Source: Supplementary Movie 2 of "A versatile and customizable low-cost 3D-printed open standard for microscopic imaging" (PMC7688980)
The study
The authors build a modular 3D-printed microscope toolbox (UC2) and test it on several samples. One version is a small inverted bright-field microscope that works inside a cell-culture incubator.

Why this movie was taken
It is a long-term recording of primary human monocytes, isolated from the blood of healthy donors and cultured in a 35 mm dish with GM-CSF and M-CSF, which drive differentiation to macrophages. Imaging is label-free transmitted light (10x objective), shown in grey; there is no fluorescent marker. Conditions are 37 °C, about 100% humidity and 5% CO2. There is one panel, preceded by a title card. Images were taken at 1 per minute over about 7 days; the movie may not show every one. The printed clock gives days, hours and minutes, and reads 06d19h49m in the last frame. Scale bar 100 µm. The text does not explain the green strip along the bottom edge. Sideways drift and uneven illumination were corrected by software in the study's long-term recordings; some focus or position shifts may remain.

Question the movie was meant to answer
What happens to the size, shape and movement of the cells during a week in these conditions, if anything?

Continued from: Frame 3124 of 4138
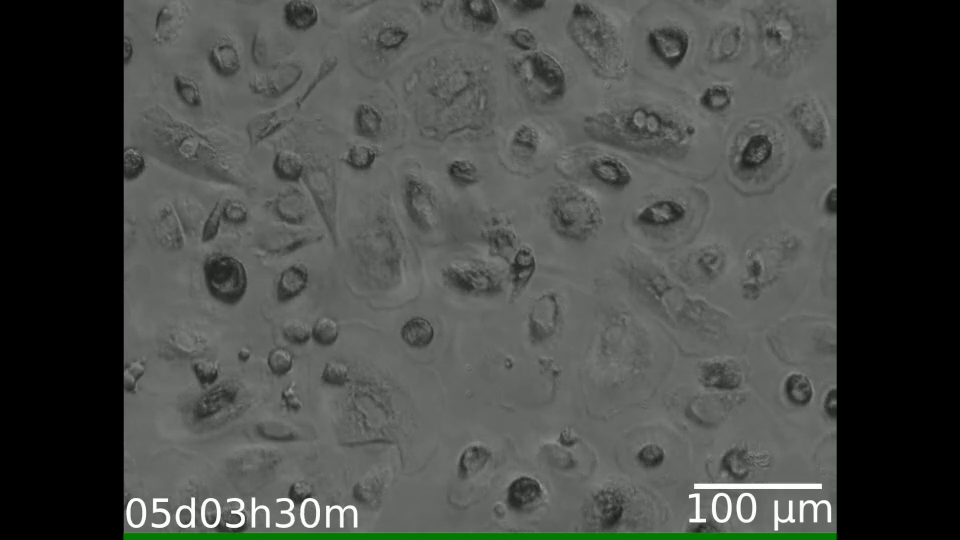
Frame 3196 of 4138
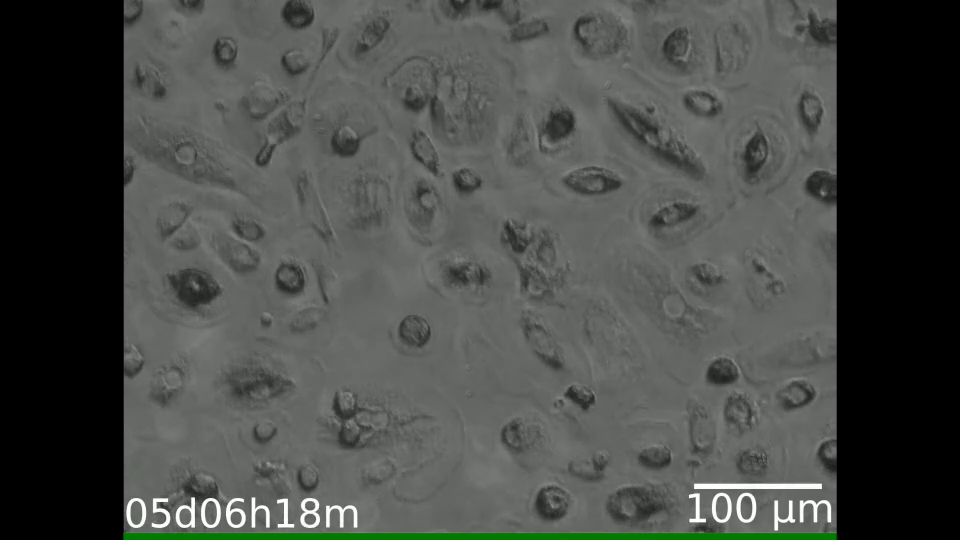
The monocyte-derived cells are pulling in stretched parts while others push out new lamellae. At upper left, a dark, club-shaped end was tied by a straight thread to a spindle above; after staying low for hours, it moved about 60 µm toward the spindle within 17 minutes, ending at 5d06h18m. Such speed fits adhesion failure followed by elastic and myosin-driven recoil. The broad sheet left of centre also shrank after 5d05h27m into a patch with dark ridges, probably ruffled or contracting cytoplasm.

Conversely, at lower left, a broad cell's curved thin margin advanced, lengthening it from about 65 to 105 µm while compact bodies gathered at its other end; contact or uptake remains open. The oval cell at upper right narrowed into a spindle of about 95–100 µm.

The loose granular particle vanished between 5d05h27m and 5d05h44m, with a compact cell lying about 25 µm away; uptake and detachment are both possible. The merged-looking dark pair at left showed two lobes again by 5d05h27m, within one thin skirt, so its smooth outline was weaker evidence for fusion or engulfment than I suggested.

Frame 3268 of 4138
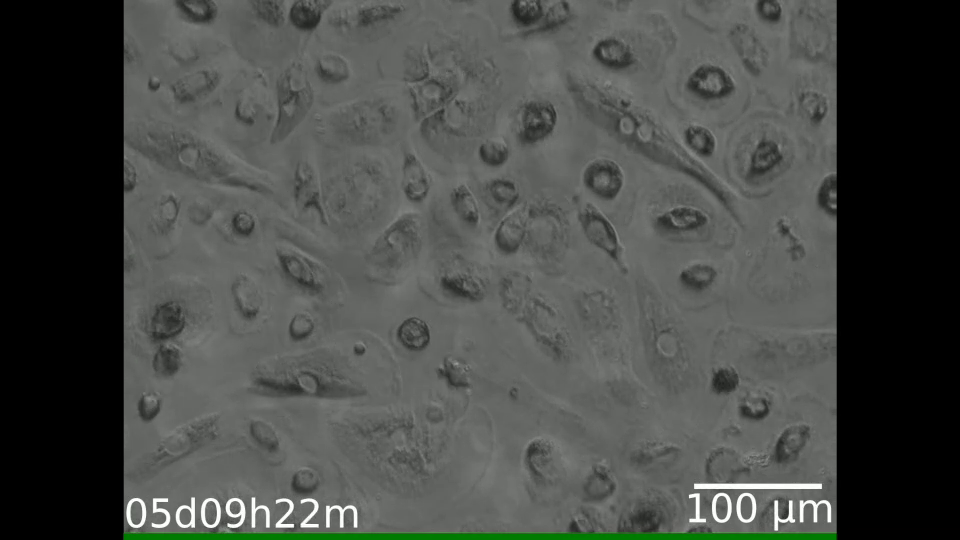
Several monocyte-derived cells are turning loose spreading into clear front–rear polarity. At lower left, a cell with a ragged body about 55 µm long broadened over three hours into a fan. Its nearly straight rear edge is now about 90 µm long, its pale nucleus-like body lies against that edge, and a thin curved margin spreads ahead. Actin polymerisation probably drives the lamella while myosin bundles the rear, yet the body moved little, so firm adhesion must be holding it.

The probable binucleate spindle stretched from about 95 to 170–180 µm, mainly by drawing out a tail, with both pale bodies still side by side. Nearby, the ridged patch left of centre relaxed into a granular disc about 60 µm wide, so its contraction was reversible.

The dark pair at left came apart between 5d08h49m and 5d09h22m, leaving one cell in its skirt and probably its partner just outside, which argues against completed fusion or engulfment. Compact bodies also moved away from the large lower cell as it widened to about 125 µm, favouring contact over uptake for at least those bodies.

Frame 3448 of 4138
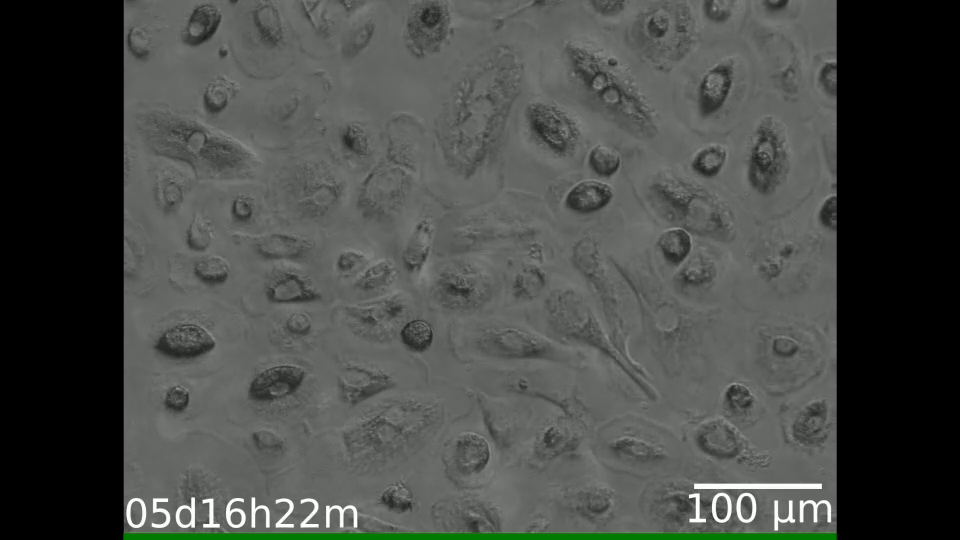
The monocyte-derived cells mostly reverse the polarity they had just built, and several become compact. The lower-left fan never ran: after 5d10h30m its long straight edge shrank steadily, leaving a dark lens about 45 µm long by 5d14h08m, close to where it began. Probably the lamella lost its protrusive drive while myosin kept contracting, so a front–rear shape alone does not predict migration.

The probable binucleate spindle lost its tail by 5d11h37m, shortened to about 65 µm, then re-extended to about 90 µm. Its two pale bodies still lie side by side, which strengthens the binucleate reading. Beside it, a compact cell pressed onto a granular one around 5d13h01m–14h08m but appears separate an hour later, so this looks like transient docking, not uptake.

Other cells did the opposite. The ridged cell near the top centre smoothed into a granular oval about 105–110 µm long, while two cells right of centre stretched past 100 µm with converging tails. Spreading is therefore still advancing in some cells, not across the population.

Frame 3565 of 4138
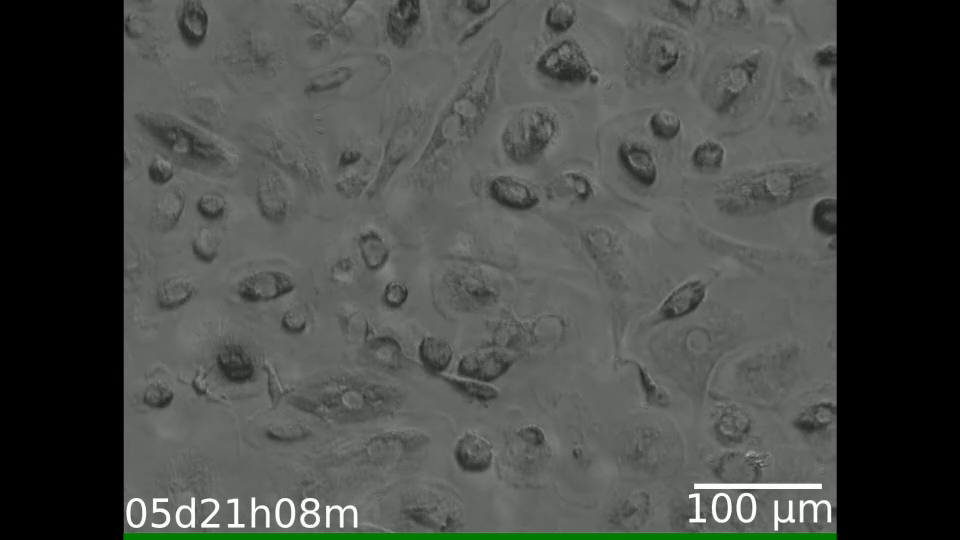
The monocyte-derived cells are cycling between compact and stretched states, so yesterday's compaction was reversible. At lower left, one of two dark lenses, about 45 µm long, flattened over some four hours into a pale, granular spindle of 90–100 µm with one clear nucleus-like body. The other rounded by 5d18h03m, became irregular, and now shows a thick core in a faint fringe, perhaps beginning to spread. At far right, a dark oval likewise thinned to nearly 90 µm in about two hours. Probably new actin protrusions and adhesions let cytoplasm spread; gaining area this fast need not mean growth.

Contraction runs alongside. A dumbbell-shaped cell left of centre lengthened to about 120 µm by 5d20h18m, then was only about 45 µm at its lower end 50 minutes later, as expected if its far adhesion failed and tension recoiled it. The probable binucleate cell shortened from about 100 to 42 µm and thickened, obscuring its pale bodies. The granular oval near top centre instead narrowed into a spindle of about 125 µm; it also shows two pale bodies, so it may be binucleate too.

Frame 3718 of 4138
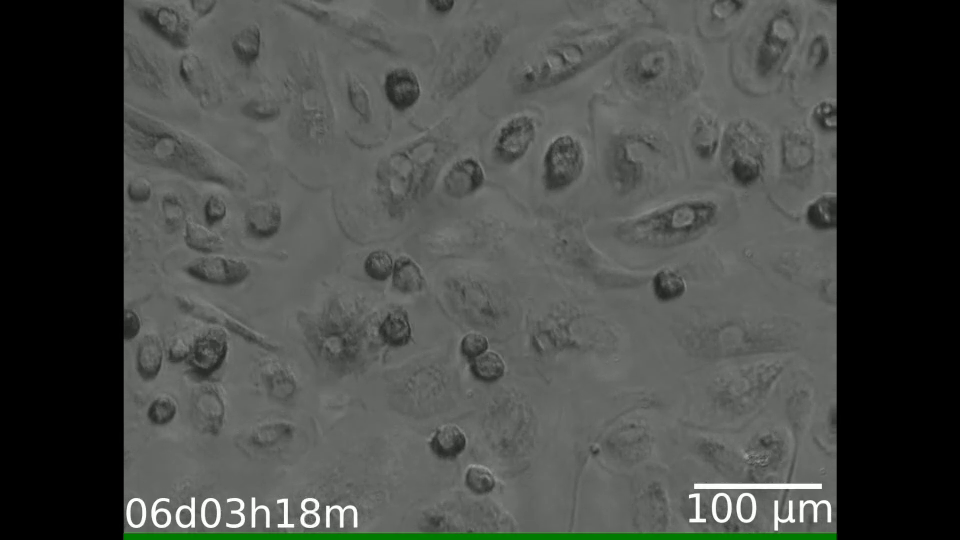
The monocyte-derived cells keep remodelling, often between the same states. At lower left, the pale spindle contracted from about 95 to 45 µm by about 6d01h, then flattened within roughly an hour, reaching about 65 µm with a ragged, radial edge. New adhesions and actin protrusions probably formed all around it, not at two poles. The other lens did not spread as I suggested: its fringe came and went, and it rounded into a thick disc.

The probable binucleate cell re-extended to about 95 µm, now with at least three pale bodies in a row, so extra nuclei or vacuoles must be considered. The second candidate broadened into a thin lamella while still showing two.

Right of centre, a lens touching a forked process was replaced by a ball about 25 µm wide by 6d00h13m. It stayed single for three hours, favouring contraction over mitosis. Above it, a spindle travelled about 75 µm, near 0.2 µm/min, while shortening slightly. Sustained enlargement of the population is not evident.

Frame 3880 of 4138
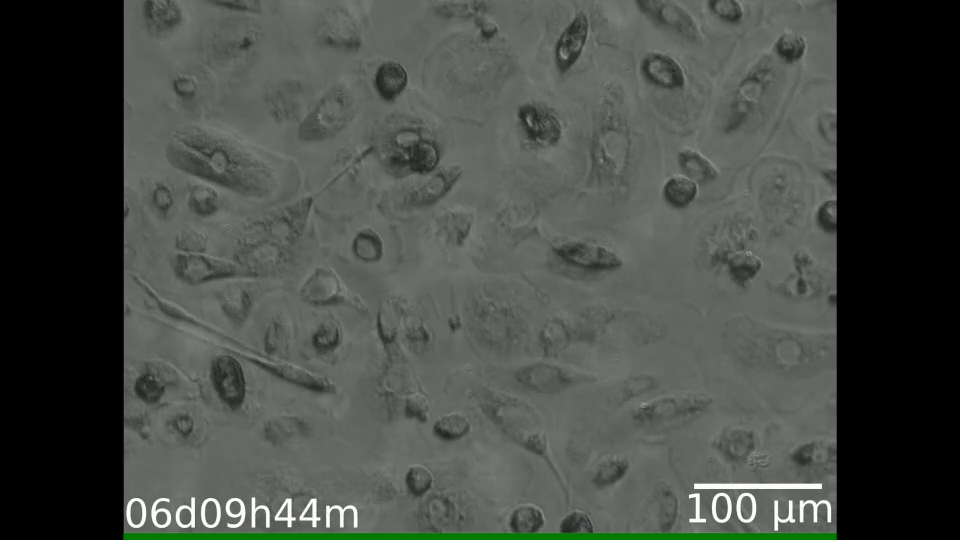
The monocyte-derived cells are converting broad contact with the dish into directed travel and strong tension. The second candidate binucleate cell crawled about 120 µm in 6.4 hours, roughly 0.3 µm/min, becoming a triangle with a straight tail still attached behind it. Two pale bodies stay with it, so a probable double nucleus does not prevent migration.

The ragged, radial cell lost its spread edge within about an hour. From that spot a column arose, perhaps built by more than one cell, and reached about 140–150 µm by 6d07h30m. It was gone by 6d09h44m, and a compact granular cell lies near its upper end, so its lower adhesions may have failed and let it recoil. At left, a spindle now reaches about 180 µm.

Near the centre, two touching round cells became teardrops meeting tip to tip by 6d04h25m, then parted. They had already been pressed together as two separate bodies for hours, so this is the release of a sticky contact rather than cytokinesis. Population-wide growth remains unclear.

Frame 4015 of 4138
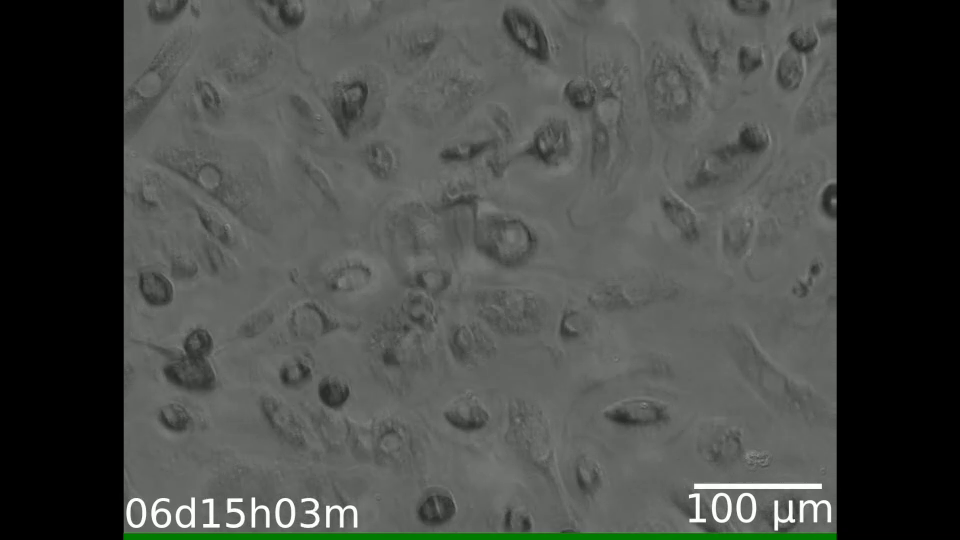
The monocyte-derived cells still extend, anchor and recoil on day seven, without clear population-wide growth. At lower right, a granular spindle sits inside a thin skirt whose curved margin reached about 55–65 µm from its centre. A second, pale cell with its own nucleus-like body lay wrapped along that margin like a crescent, so the sharp arc that appeared by 6d10h37m is the border between two cells rather than a new lamella alone. The border held for hours while the body advanced only about 30 µm, then the body thickened into a 50 µm lens. Probably adhesion holds the skirt, and contact with the spread cell may set the crescent's shape.

The triangular cell lost its tail by 6d10h34m, and the 180 µm spindle disappeared as a spindle in the same interval, consistent with failed adhesions. A rod then rose beside the triangle, but a neighbour overlaps it, so the two pale bodies can no longer be followed.

Near top centre, compact cells crowded onto a broad cell and then separated, favouring docking over uptake. At the bottom, a rounded cell now shows a pale line across its middle. This may be a mitotic plate or furrow; two daughters separating would be needed to support division.

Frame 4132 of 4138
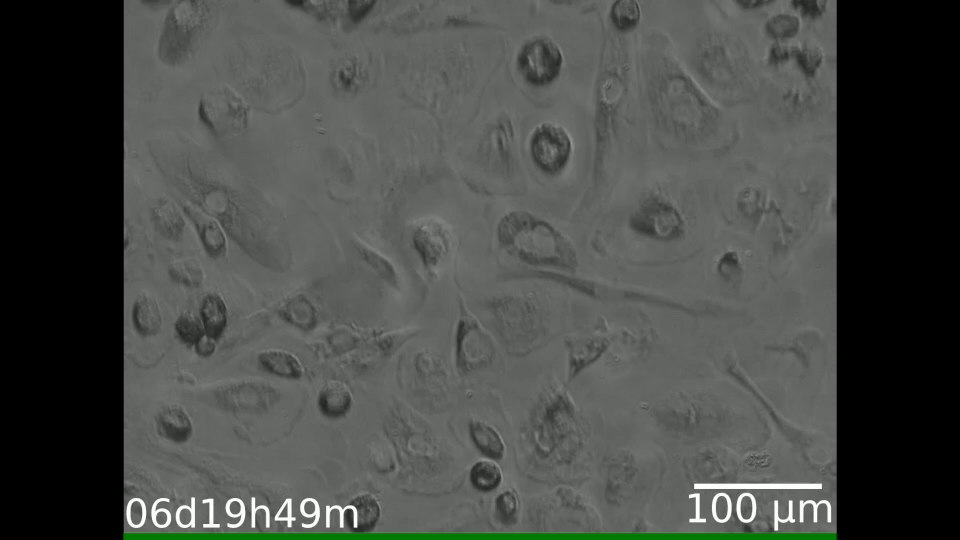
The monocyte-derived cells end the week still remodelling. The rounded bottom cell stayed single and flattened into a lens about 50 µm long by 6d16h44m, so its pale line was not evidence of division. The lower-right lens spread into a thin granular sheet about 95 µm wide from 6d17h34m; cytoplasm probably flowed back out into its anchored skirt.

Other cells move or stretch. A dark ball about 22 µm across travelled some 140 µm in 3.4 hours, near 0.7 µm/min, without visibly flattening, then stopped beside another cell. Weakly adherent amoeboid crawling is likely, though passive rolling is possible. A pale spindle lengthened from about 75 to 185 µm as adhesions probably held its ends.

Over the week, many cells became larger, flatter and more varied in shape, while compact cells persist and motility continues. Cells covered about 16% of the dish in the first ten hours and over half by the end, partly because more cell bodies lie in view. This fits macrophage differentiation but cannot prove it without markers.

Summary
Primary monocytes kept alive by M-CSF and GM-CSF grip the dish through integrins, spread by actin-driven protrusion, and probably recoil by myosin contraction when adhesions fail. At one minute on the clock the population was already mixed: many compact cells of about 12–18 µm, plus flattened spindles and sheets, so attachment had begun earlier. By about 21 hours more cells were spread and crawling, and during day two several reached 50–75 µm. After a pause near 2d14h, broad cells reached about 80–90 µm by days three to four. From then on, reversible remodelling outweighed clear further enlargement of the largest cells, although a few exceeded 100 µm. Individual cells switched between disc, fan, spindle and compact forms within hours, with some spindles stretching to 160–340 µm and then recoiling. Broad cells could travel at 0.3–0.6 µm/min or stay put for a day. Two cells divided, near 4d12h and 4d17h. At 6d19h49m, thin spread cells still lay beside compact ones. The sharp granular clump near the scale bar is fixed dirt in the optics, so it says nothing about phagocytosis.

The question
The movie answers this partly. Many cells became larger in outline, flatter and more varied in shape: compare frame 37 (mostly compact cells and small spindles) with frames 1603, 2773 and 3448 (broad granular cells with thin margins). The share of the dish under cells rose from about 16% in the first ten hours to 30% on day two, about 40% by days three to four and 50–57% from day five. Most of the gain came in the first three to four days, and part of it reflects more cell bodies in view. Two cells that rounded to divide were about 30 µm across, against 12–18 µm for most compact cells at the start, which suggests that at least these cells gained volume as well as area. Movement persisted to the end, as frames 2521 and 4132 show, but no consistent change in speed was established, because only selected cells were followed and the whole field also slides at times. The response was uneven, since compact cells remain in the last frame. In the paper's separate 48-hour recording, described as unstimulated, most cells are still round at 1d22h, but that dish is far denser and not a matched control. All this fits macrophage differentiation, but without markers it cannot prove identity or cause. Early focus change also limits the size claim.

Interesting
First, some spread cells carried two or more pale, nucleus-like bodies, one from about 4d14h to 6d02h (side by side in frame 3448). Fusion or failed cytokinesis could produce this, but a third body appeared later in that cell, so vacuoles remain possible. No fusion was seen to complete: pairs that looked merged came apart. Confidence is moderate; test with a live DNA dye and mixed populations carrying two membrane labels.

Second, two cells rounded into balls and were cleft in two within 17 minutes, at 4d11h49m–4d12h06m and 4d17h08m–4d17h25m. A proliferating subset is known under M-CSF (PMC2688256). Confidence is high for these events and low for their frequency; test with histone labelling, EdU incorporation and lineage tracking.

Third, a cell could stretch beyond 150 µm and recoil within an hour, and a 90 µm fan could collapse without running. Polarity may therefore be limited by adhesion release rather than protrusion. Confidence is high for the shape changes and low for the mechanism; test with LifeAct and paxillin imaging, myosin II or ROCK inhibition, and dishes of varied integrin ligand density.

Fourth, cells repeatedly reached a loose granular particle between 3d22h and 5d02h, one carrying it about 50 µm out and back, without visible uptake; it vanished at about 5d05h30m, by uptake or detachment. Confidence is high for the gripping and low for its fate; test with labelled beads.

